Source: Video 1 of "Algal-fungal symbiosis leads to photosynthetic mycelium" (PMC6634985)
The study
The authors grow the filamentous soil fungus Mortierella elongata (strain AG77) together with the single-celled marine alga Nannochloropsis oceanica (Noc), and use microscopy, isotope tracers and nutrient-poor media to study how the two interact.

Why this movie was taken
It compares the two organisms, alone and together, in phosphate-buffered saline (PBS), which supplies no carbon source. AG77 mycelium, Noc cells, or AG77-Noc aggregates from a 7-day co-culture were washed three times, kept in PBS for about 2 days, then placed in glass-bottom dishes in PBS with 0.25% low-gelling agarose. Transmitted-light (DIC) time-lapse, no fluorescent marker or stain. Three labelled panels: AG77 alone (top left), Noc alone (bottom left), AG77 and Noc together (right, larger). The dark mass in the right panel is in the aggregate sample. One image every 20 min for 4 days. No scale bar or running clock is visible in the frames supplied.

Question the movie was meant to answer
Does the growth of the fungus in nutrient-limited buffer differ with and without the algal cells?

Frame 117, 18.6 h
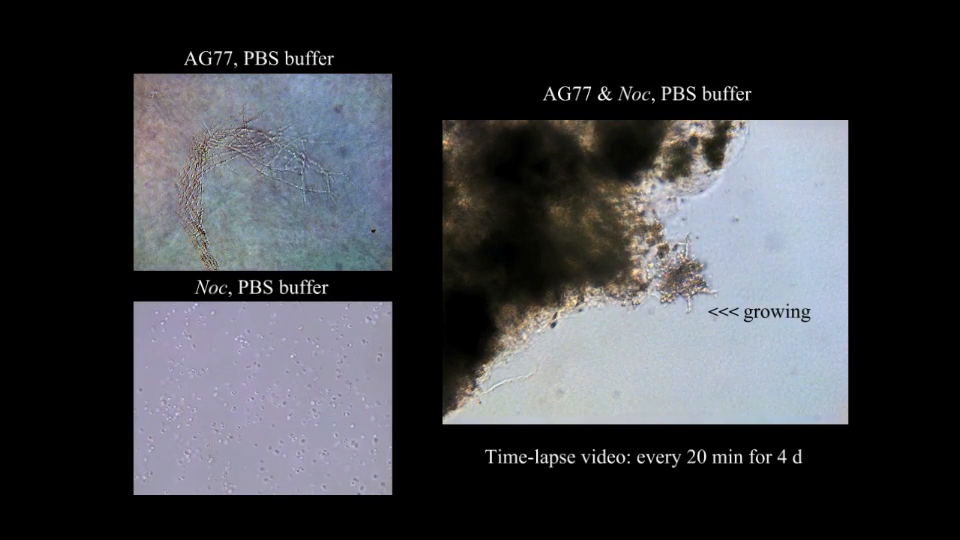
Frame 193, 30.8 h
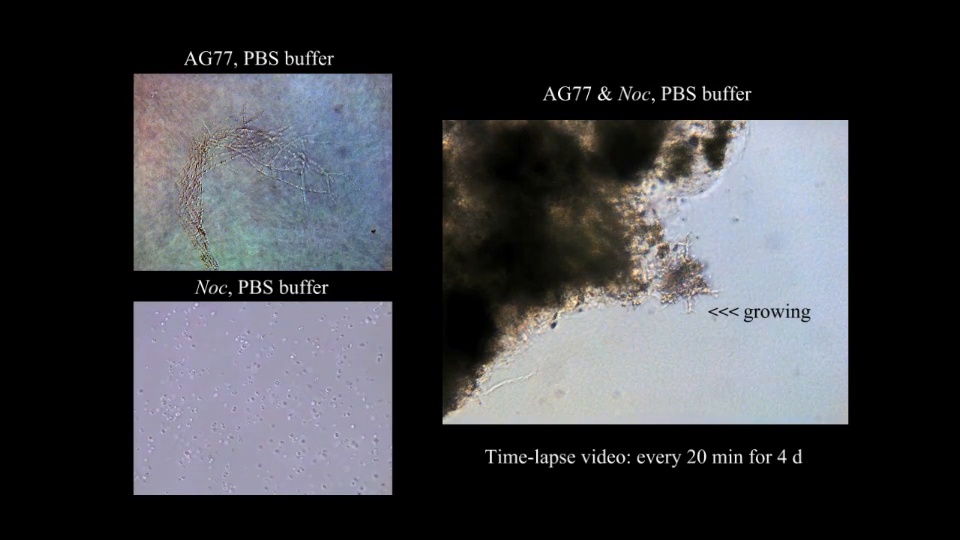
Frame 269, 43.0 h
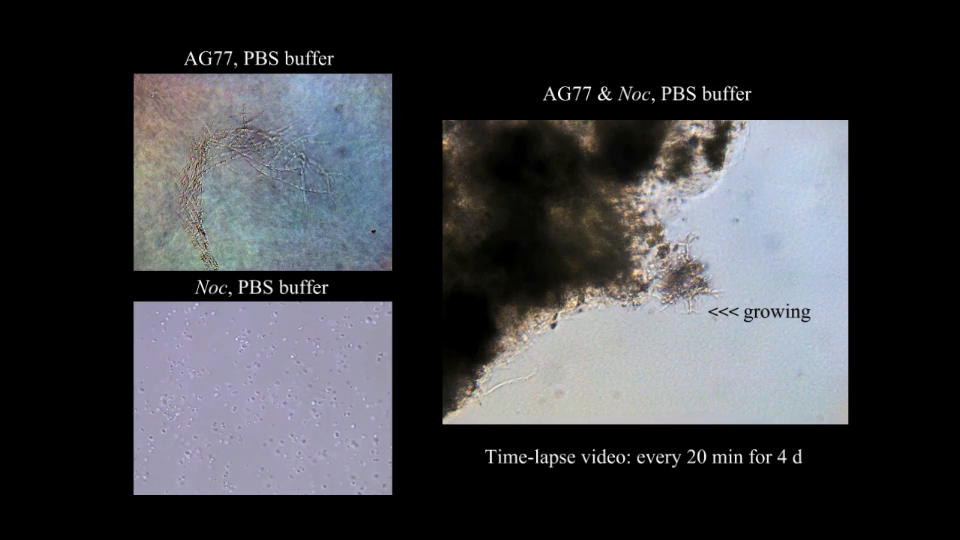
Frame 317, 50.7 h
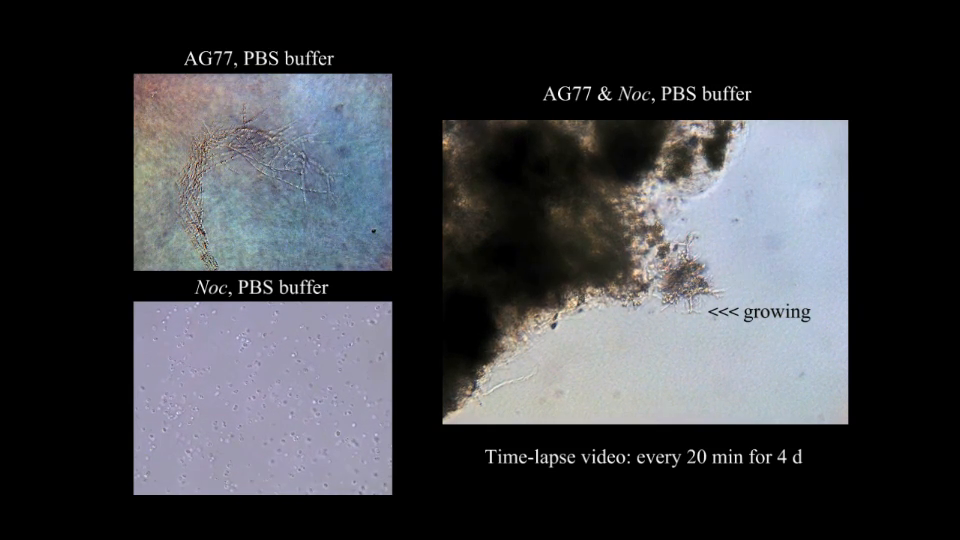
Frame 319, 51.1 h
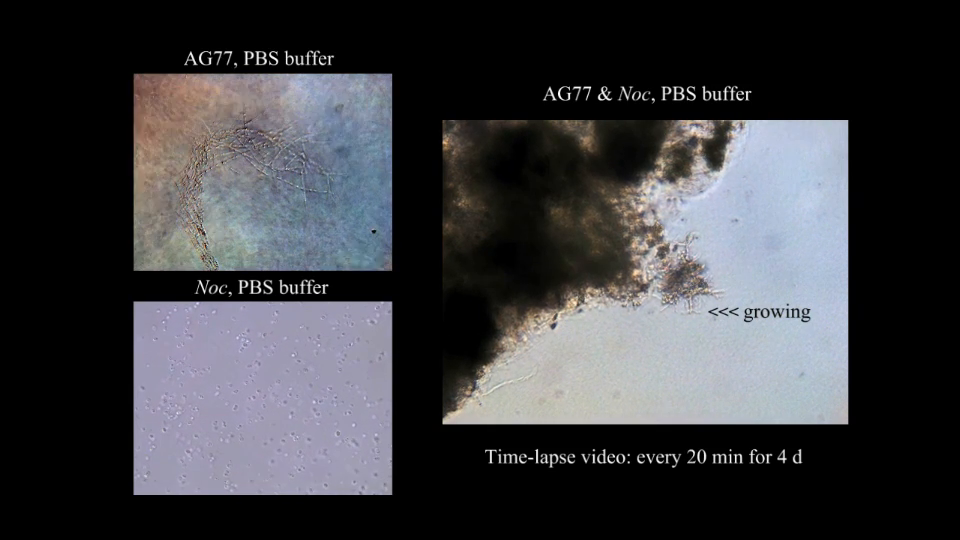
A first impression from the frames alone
Starved co-cultured fungus regrows as thin new branches near old blunt tips, while the old thick tubes do not resume extension. Frames: from about 15 h fine branches appear beside or behind blunt thick tips, one on each side of the lower hypha's end, a fork on the outward hypha and a fringe on the lower edge. The thick tubes keep their length. Established: narrow secondary hyphae are reported in carbon-starved Aspergillus niger, built from recycled older compartments. Inference: the old apices may be sealed, damaged by washing or depolarised, so resources go to cheap exploratory hyphae. If so, some growth credited to the algae could be self-funded. The experiment was set up to ask whether the fungus grows, not whether it switches hyphal form.

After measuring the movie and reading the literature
Starved fungus sprouts faint, very slow new branches
In salt buffer with its algal partner, one clump of the fungus slowly sprouts faint short branches at and behind older hyphal ends, but one of three old ends that could be traced lengthens forwards, and the new growth could not be shown to be thinner.

The movie asks whether the fungus M. elongata AG77 grows in carbon-free buffer with and without algae. The first reader saw thin branches sprouting near old blunt hyphae that did not resume growth, and proposed a starvation switch to narrow, self-funded hyphae.

The tests that would decide this are missing: there is no z-stack, wall label, scale bar, fed comparison or matched algae-free aggregate. The width test that could be run does not support narrowing of the outward continuation.

The sprouting is real in the one clump examined. The panel is stable to 0.1 px. New structure appears from about 13-19 h and grows to the end, with almost no signal in empty background. A picture jump at 70 h barely changes the lower count. A shift of a few pixels in the first 8 h is settling.

The rule that old tips stay shut holds for 2 of 3 traced tips. The lower hypha stays at about 10.5-11 px from 9 h to 95 h while a branch at its end lengthens to 12.5 px. The upper hypha moves only about 1 px, or 3 px at the lowest threshold. The outward hypha lengthens in line from its old tip, from 12 px at 12 h to 20 px at 50 h, as well as forking.

The continuation of the outward hypha is as wide as its early parent (2.3-2.6 against 2.3 px); the right branch reads 2.0 px. The same measure detects a parent artificially shrunk to 75%, but added blur hides it. 'Thin' therefore rests on fainter contrast and the eye.

Slow starvation growth is one reading; starvation-thinned hyphae with recycling are established in A. niger. Branching behind a damaged apex is also ordinary, and the co-culture mycelium was blended and the samples washed. The movie does not separate them, nor does it show where the carbon came from. The alone panel has no obvious new branch by eye, but a different history and an uninformative count.

Video 4, opened from a culture not stated to be in PBS, shows faint narrow hyphae at its start, so narrow hyphae may not be specific to starvation. The paper says that aggregate hyphae kept growing, not how; figures viewed do not plot it. My searches found no direct Mortierella precedent. This is a weakly resolved, single-clump example of known fungal behaviour, so interest is low.

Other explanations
1. Ordinary regrowth after damaged or cut ends: about 45%, not exclusive of starvation. Mycelium for co-culture was blended and later washed; lateral branches back up a damaged apex in three fungi including Rhizopus. Fits the stalled lower tip; against, the outward tip extends in line. No damage is seen directly.
2. Focus or settling revealing branches already present: about 10% as main cause. For: clump settling of about 2-4 px in the first 8 h, the picture jump at 70 h, faint late upper extension. Against: gradual elongation, no matching step in counts.
3. Algal carbon pays for the growth (authors' view): about 50% as at least a contributor. For: carbon transfer in the paper and fungal biomass gain in N-free f/2. Untested in this movie. The AG77-alone panel shows no obvious new branch by eye, but it had a different history (about 2 d in PDB), a smaller panel and rising texture that made its count uninformative.
4. Contaminating filaments or crystals: about 5%. No marker excludes them; attachment at hyphal ends argues against.

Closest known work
Nearest: PMC3527191 (passages read): carbon-starved A. niger grows a second population of thin hyphae (about 1 vs 3 microns) at the expense of old compartments, and cites the same in A. oryzae flow chambers. Same: starvation and new growth beside old hyphae. Differs: septate ascomycete, no partner, widths measured, non-branching filaments. Left as new: only that a Mortierella-alga aggregate in buffer shows slow branching at and behind old ends; not thinning or recycling.
PMC7138781 (passages read): branches back up damaged apices in septate fungi and Rhizopus; laser damage, not starvation. PMC10964749 (passages read): AM fungal hypha retracts cytoplasm, then branches shortly behind the tip, at obstacles. PMC6779839 (passages read): AG77 extends about 5 mm/day in liquid medium. PMC6013958 (passages read): AG77 hyphae given as <2 microns. Searches for Mortierella or zygomycete thin starvation hyphae returned nothing direct.

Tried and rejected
Claim that all old tubes keep their length: against it, 1 of 3 traced tips extends by about 8 px, and the upper tip shows a faint 1-3 px advance. Thinness: the continuation is not narrower than its early parent (2.3-2.6 vs 2.3 px); the right branch is 2.0 px, within what blur and uncertain depth could alter. An earlier coarser width reading was likewise near the blur floor. The parent itself reads wider and fainter later (2.7, 3.2 px), so focus or neighbouring branches disturb the measure. AG77-alone count: uninformative, as texture rises too (206 of 24,759 px; 1451 of 12,503 px with another setting). Downsizing the aggregate by 0.64 still left branches detectable (0 to 69 px), weak support for the control if magnification was equal. Left-branch and long-tube traces failed. Picture jump at 70 h: rejected as main cause of the branches.

